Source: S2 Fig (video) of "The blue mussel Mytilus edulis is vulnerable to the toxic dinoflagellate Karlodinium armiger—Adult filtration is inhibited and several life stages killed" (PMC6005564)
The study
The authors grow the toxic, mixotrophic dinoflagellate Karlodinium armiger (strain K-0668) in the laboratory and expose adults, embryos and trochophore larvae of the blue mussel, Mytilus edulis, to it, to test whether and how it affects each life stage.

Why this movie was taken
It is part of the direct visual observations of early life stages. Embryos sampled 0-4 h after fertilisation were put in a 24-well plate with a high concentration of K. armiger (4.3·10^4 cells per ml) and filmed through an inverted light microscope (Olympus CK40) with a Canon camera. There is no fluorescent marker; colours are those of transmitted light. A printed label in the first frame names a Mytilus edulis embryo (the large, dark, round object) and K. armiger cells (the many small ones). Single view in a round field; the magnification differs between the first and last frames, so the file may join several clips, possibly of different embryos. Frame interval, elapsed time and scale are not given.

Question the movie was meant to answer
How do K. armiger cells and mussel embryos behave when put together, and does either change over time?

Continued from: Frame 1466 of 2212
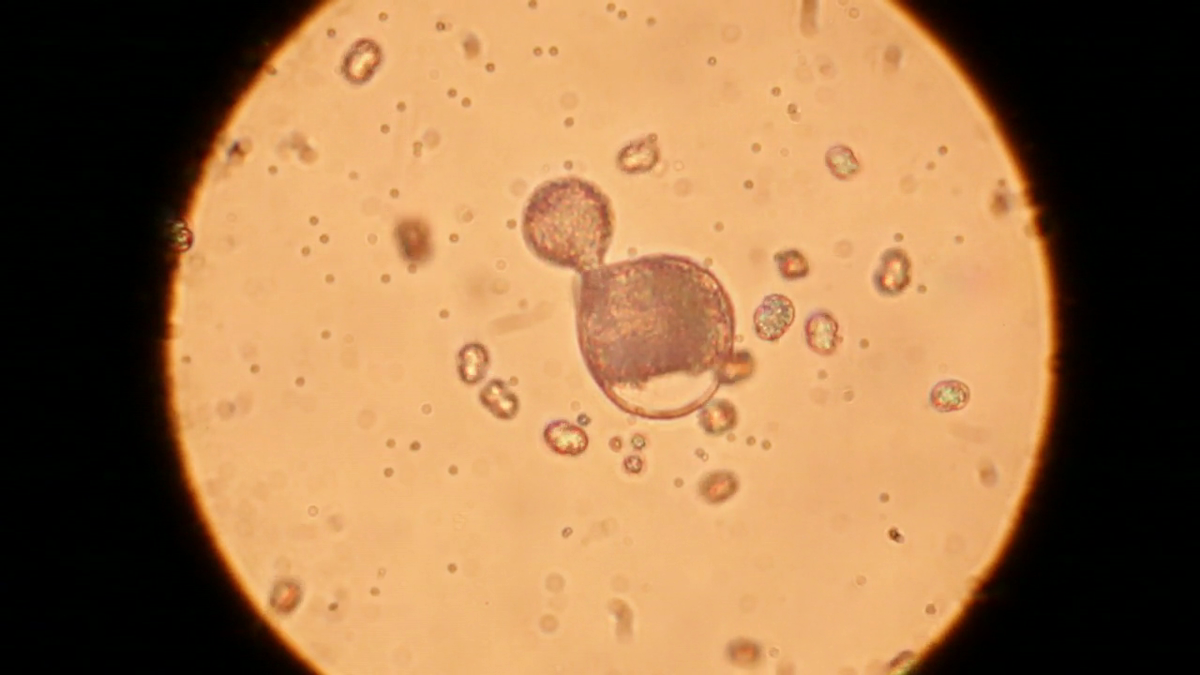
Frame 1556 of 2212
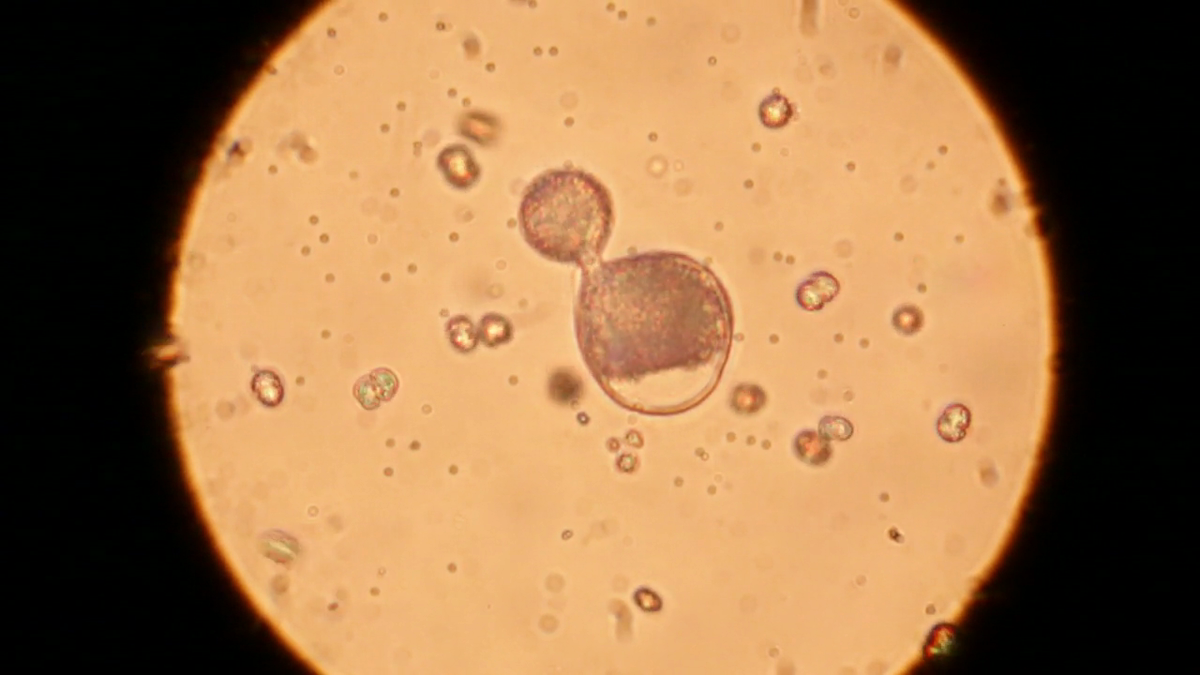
The embryo's extrusion nears a standstill: the bleb widens by at most a few percent, rounds up and moves slightly away from the vitelline coat as its neck becomes longer and paler. Rounding fits tension in an intact membrane or cortex, and the thin neck suggests little dense cytoplasm now passes through. Inside the coat, the dense contents retreat mainly on one side, so their edge slants and the clear space reaches farther up that flank. The push has probably weakened as pressure was relieved, or the narrow opening limits flow. The bleb could pinch off, but it has not.

The *K. armiger* cells do visit the extruded material: a two-lobed cell sits on the bleb's far tip for a while and leaves, and others linger near the neck before the site clears. This softens the earlier impression that they ignore it, but the visits are brief, the bleb does not shrink, and no uptake or leakage is visible.

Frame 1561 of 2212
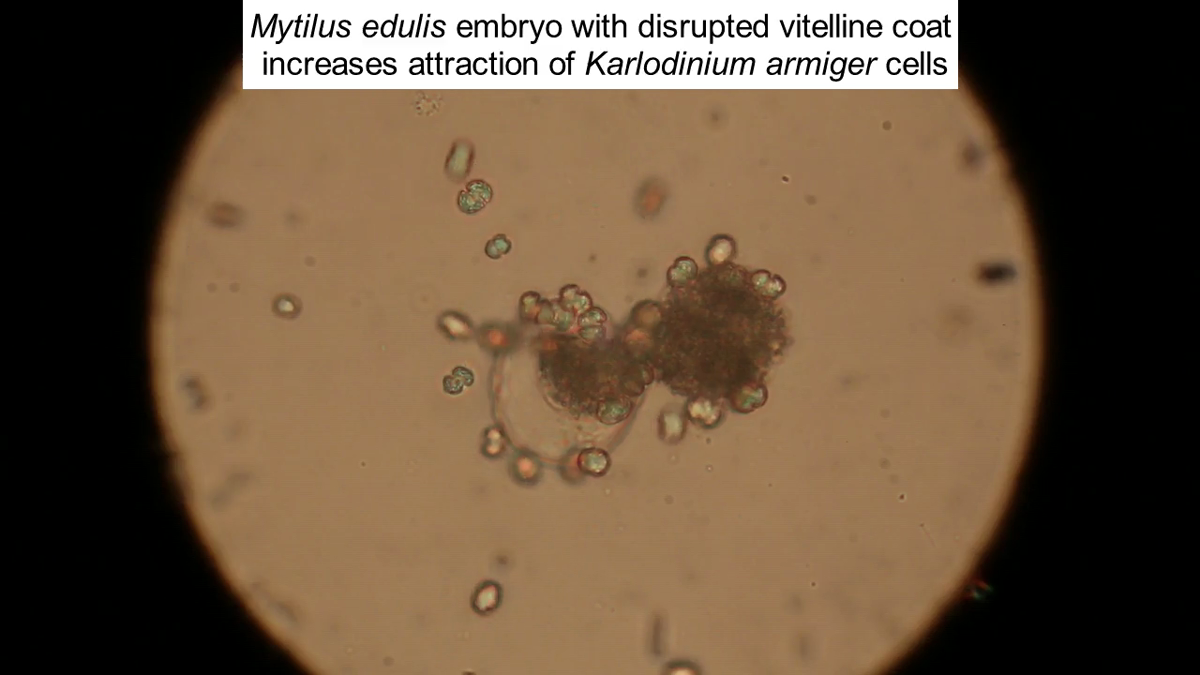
*Karlodinium armiger* now crowds an embryo whose contents have largely left the vitelline coat. This is a new clip, possibly of another embryo, so it does not measure how fast the crowd formed. The coat persists as a thin, mostly empty shell with a dense remnant near the opening, and the extruded mass is nearly as wide as the coat itself. The coat has thus failed locally rather than dissolved.

Unlike the earlier smooth bleb, the extruded mass has a ragged, granular edge, so its membrane has probably broken down and yolk-rich cytoplasm is exposed. About twenty algae lie on or near the mass, the neck and the coat, while few swim elsewhere. The label states that disruption increases attraction. Leaking solutes are a likely cue, which could explain why the smooth, probably sealed bleb drew only brief visits, but longer exposure could also build this crowd. No peduncle or uptake is resolved.

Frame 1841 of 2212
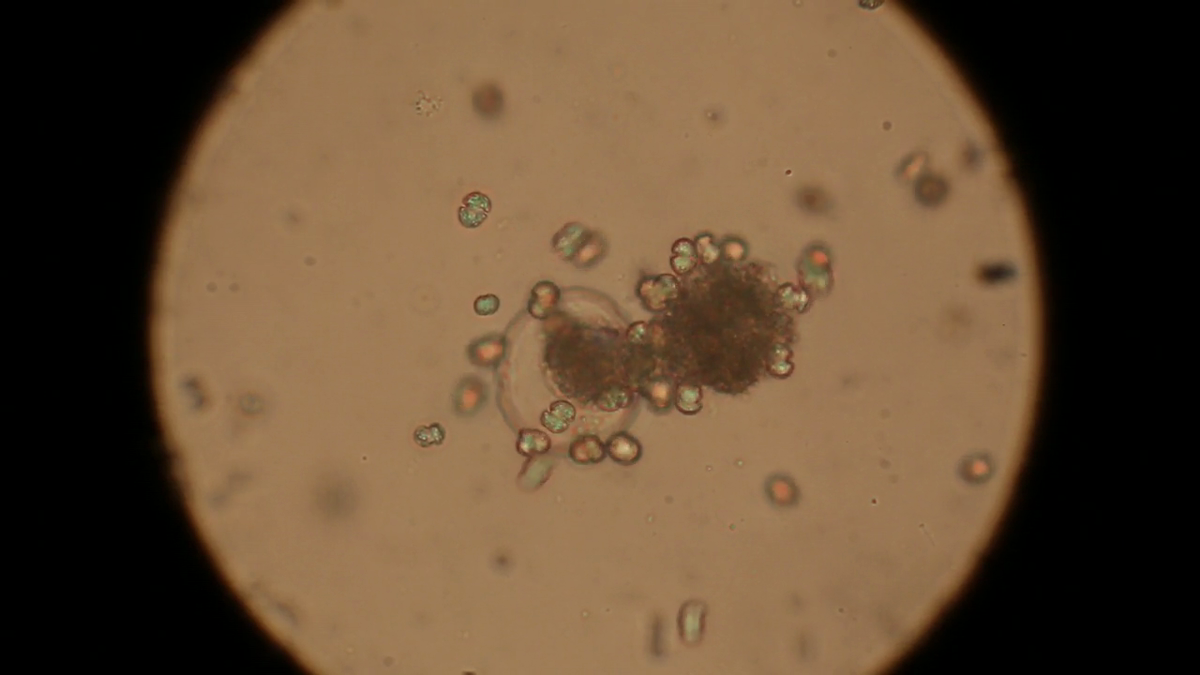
The *K. armiger* cells keep the ruptured embryo under a crowd of about twenty whose members largely change. The group above the coat disperses, cells come and go along the extruded mass, and a short-lived cluster gathers off its far tip, then thins. Arrivals therefore roughly balance departures, as expected if leaking solutes keep drawing in and delaying swimmers that do not stay attached. Two cells away from the embryo barely move, so a bulk current is unlikely to explain the crowd.

Some contacts last: one cell stays against the dense remnant near the opening throughout, another holds the remnant's opposite side for more than half the interval, and a two-lobed cell settles over or inside the coat's clear space early and remains there to the end. Several also line the emptied side of the coat, which suggests that a diffusing cue or the coat itself holds them, rather than contact with cytoplasm alone.

The embryo holds its orientation for the first half, then swings by about 20 degrees and back, carrying coat and both masses together, probably pushed by flagella. The coat survives and neither dense mass clearly shrinks: their projected size stays constant within measurement scatter. Persistent association is shown; consumption is not.

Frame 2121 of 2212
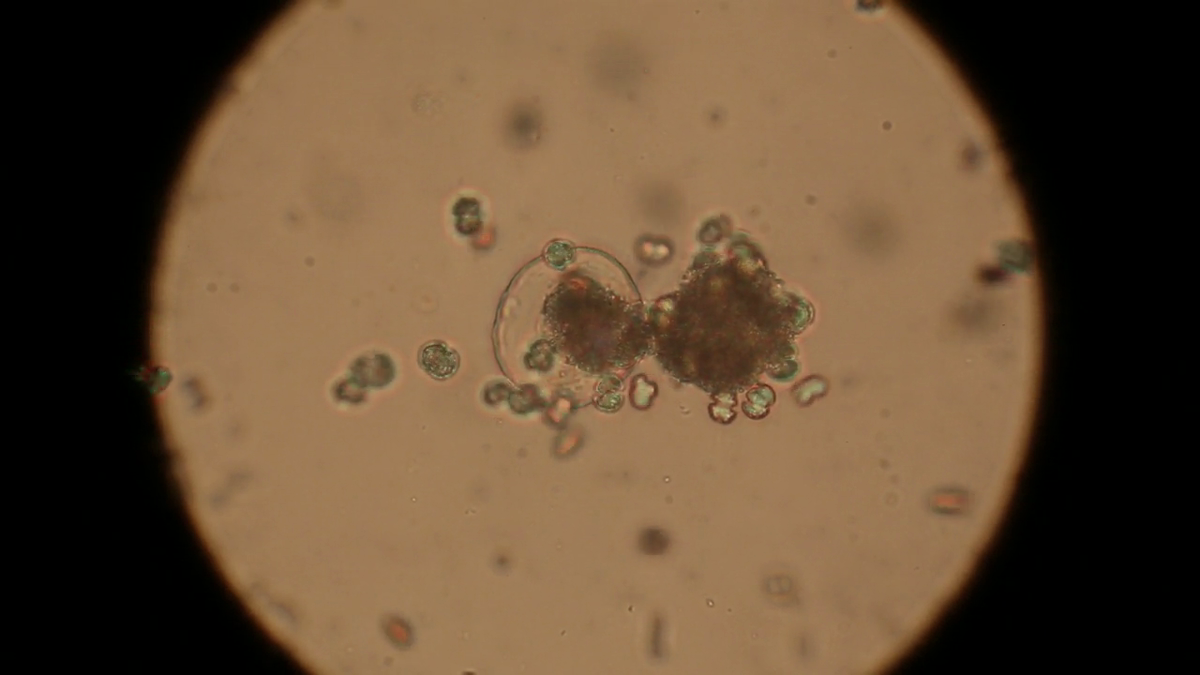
The *K. armiger* cells maintain the siege without visibly consuming the embryo. The embryo turns by roughly 15 degrees early in the interval, much as it had just swung before, then holds its orientation. A cell at the coat's rim swings with it, as attachment would produce, and flagellar pushing by the algae remains likelier than a bulk current.

Occupancy rises to a little over twenty at first and ends at fifteen to twenty. Algae line the extruded mass throughout. The two-lobed cell already over the coat's clear space stays there for the whole interval beside the remnant, and for a time three cells share that space. One of the newcomers roams across it and then leaves over the coat's outline, on the side away from the neck where no gap is visible; a small one that had settled at the rim moves in and back out there too. Such crossings mean that at least these cells pass above or below the coat, so lying within its outline does not show entry. The cell long held at the dense remnant is lost from view as the focus changes, so its departure is uncertain.

With the coat in better focus, its outline is thin and round, interrupted only where a narrow neck joins the two masses. This supports a local breach in a stiff coat. Neither mass clearly shrinks, so any feeding is slow or too small in volume to detect.

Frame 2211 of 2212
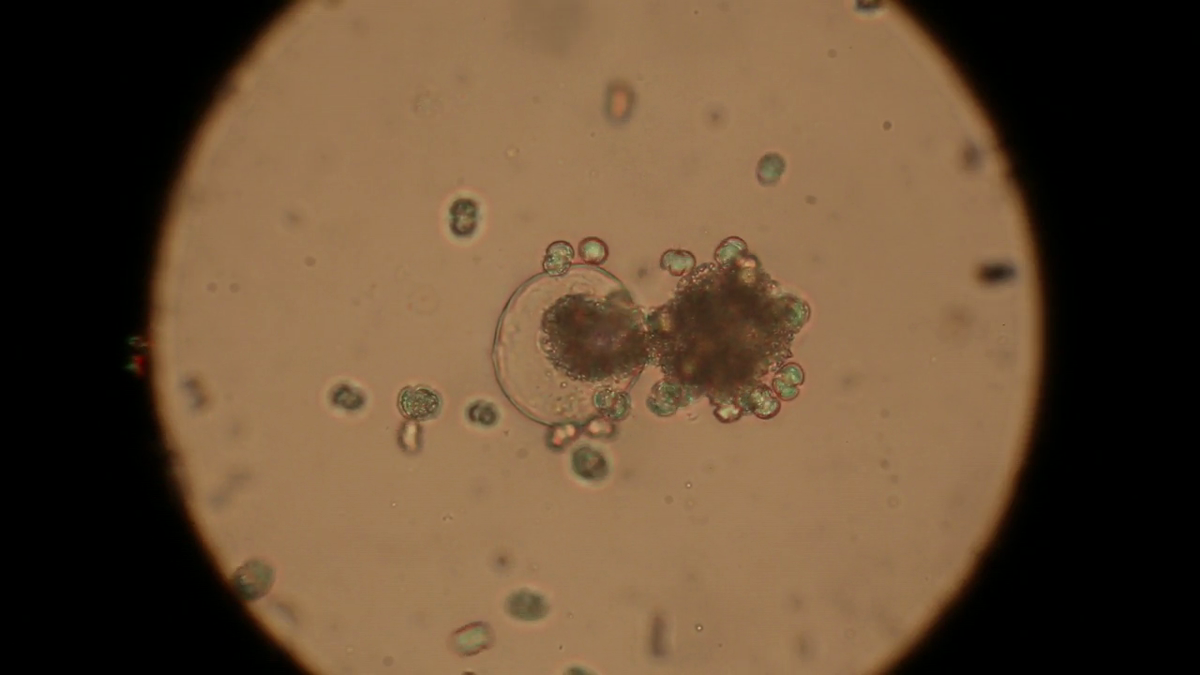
The *K. armiger* cells finish the movie still holding the ruptured embryo, and one patrols the edge of its remaining contents. That two-lobed cell, the long-time occupant of the space beside the dense remnant, stays put for about half the interval, then follows the remnant's edge around to the neck. Its close tracking suggests that the remnant itself, or what leaks from it, guides the cell. Whether it is inside the coat stays open: it is blurred while the coat's rim is sharp, so it lies at another depth, and another cell meanwhile swims across the clear space and over the coat's outline on both sides, which only a cell above or below the coat could do if the coat is closed there.

Another cell stays at the coat's rim while repeatedly changing orientation, as expected if it is anchored with its flagella still beating; a second joins it late. Others hold the opposite rim and line the extruded mass, keeping occupancy at roughly fifteen to twenty cells. The coat itself therefore retains algae, not only exposed cytoplasm.

The embryo shifts and turns by about 10 degrees and back, but coat and dense masses keep their size. The movie supports lasting attraction and attachment to damaged embryos; feeding and the cause of rupture remain unproven.

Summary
*Karlodinium armiger*, a swimming dinoflagellate that can also eat prey, meets mussel embryos that are yolk-filled, probably not yet ciliated, and protected by a vitelline coat. The movie joins five clips, possibly of different embryos, so times are frame numbers and the clips are not one measured course.

In frames 1-221 two or three algae stay on a smooth embryo, which slowly turns by about 30 degrees. In frames 226-501 about ten surround an embryo whose blunt corner one alga holds throughout; it turns and is carried about 0.7 of its diameter, probably by their flagella. In frames 506-901 about thirty cover a partly cleaved embryo, with surviving lobes beside a pale, possibly lysed blastomere. In frames 906-1556 an embryo pushes dense contents through a presumed local hole in its coat: a corner shows near 1005, the resulting bleb reaches two-fifths of the embryo's width by 1186 and three-fifths by 1466, then nearly stops. In frames 1561-2211 fifteen to a little over twenty algae occupy a ruptured embryo, its stiff coat and its ragged extruded mass. Most come and go, while a few hold on. Leaking solutes probably attract or delay them. Uptake is never resolved.

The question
The movie answers partly. The algae linger on embryos and gather around them, most densely at 506 and persistently from 1561 to 2211, while individual cells turn over. Within clips their numbers show no lasting rise, so growing attraction is inferred from comparing clips and from the label at 1561.

The embryos do little actively; their turning is probably imposed by the algae. One clearly changes: its contents herniate between 906 and 1556. The label blames algal attack, but no alga is visible touching the spot when the bulge begins, no embryo without algae is shown, and toxin, direct damage and faulty development cannot be separated. Feeding and embryo death are not demonstrated.

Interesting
1. Extrusion begins with no visible alga at the site (near 1005), while one alga stays on the far flank until about 1205, and it continues after most algae leave (1186-1466) as clear space deepens behind the contents. Osmotic swelling or cortical contraction may drive it; related karlotoxins form membrane pores (PMC10996815). I am confident of the sequence, less of the force. Test: puncture coats without algae, vary osmolarity, inhibit actomyosin, and compare embryos in cell-free culture filtrate with controls.

2. The smooth bleb draws only brief visits (to 1556), whereas the ragged mass is crowded (1561-2211). An intact membrane may hold back the attractant. Confidence is low to moderate, because embryo and exposure time may differ. Test: offer intact, blebbed and lysed embryos at matched densities, or capillaries of embryo extract, and add a membrane-impermeant dye.

3. Algae also hold to the emptied coat, and one long-resident cell tracks the inner remnant's edge (2121-2211). Retention is fairly certain. Entry is doubtful, because other cells cross the coat's outline away from the opening (about 2085 and 2185-2201) and so pass above or below it. Test: offer washed, empty coats, and use confocal stacks with labelled coat and embryo cytoplasm to show entry and any uptake.

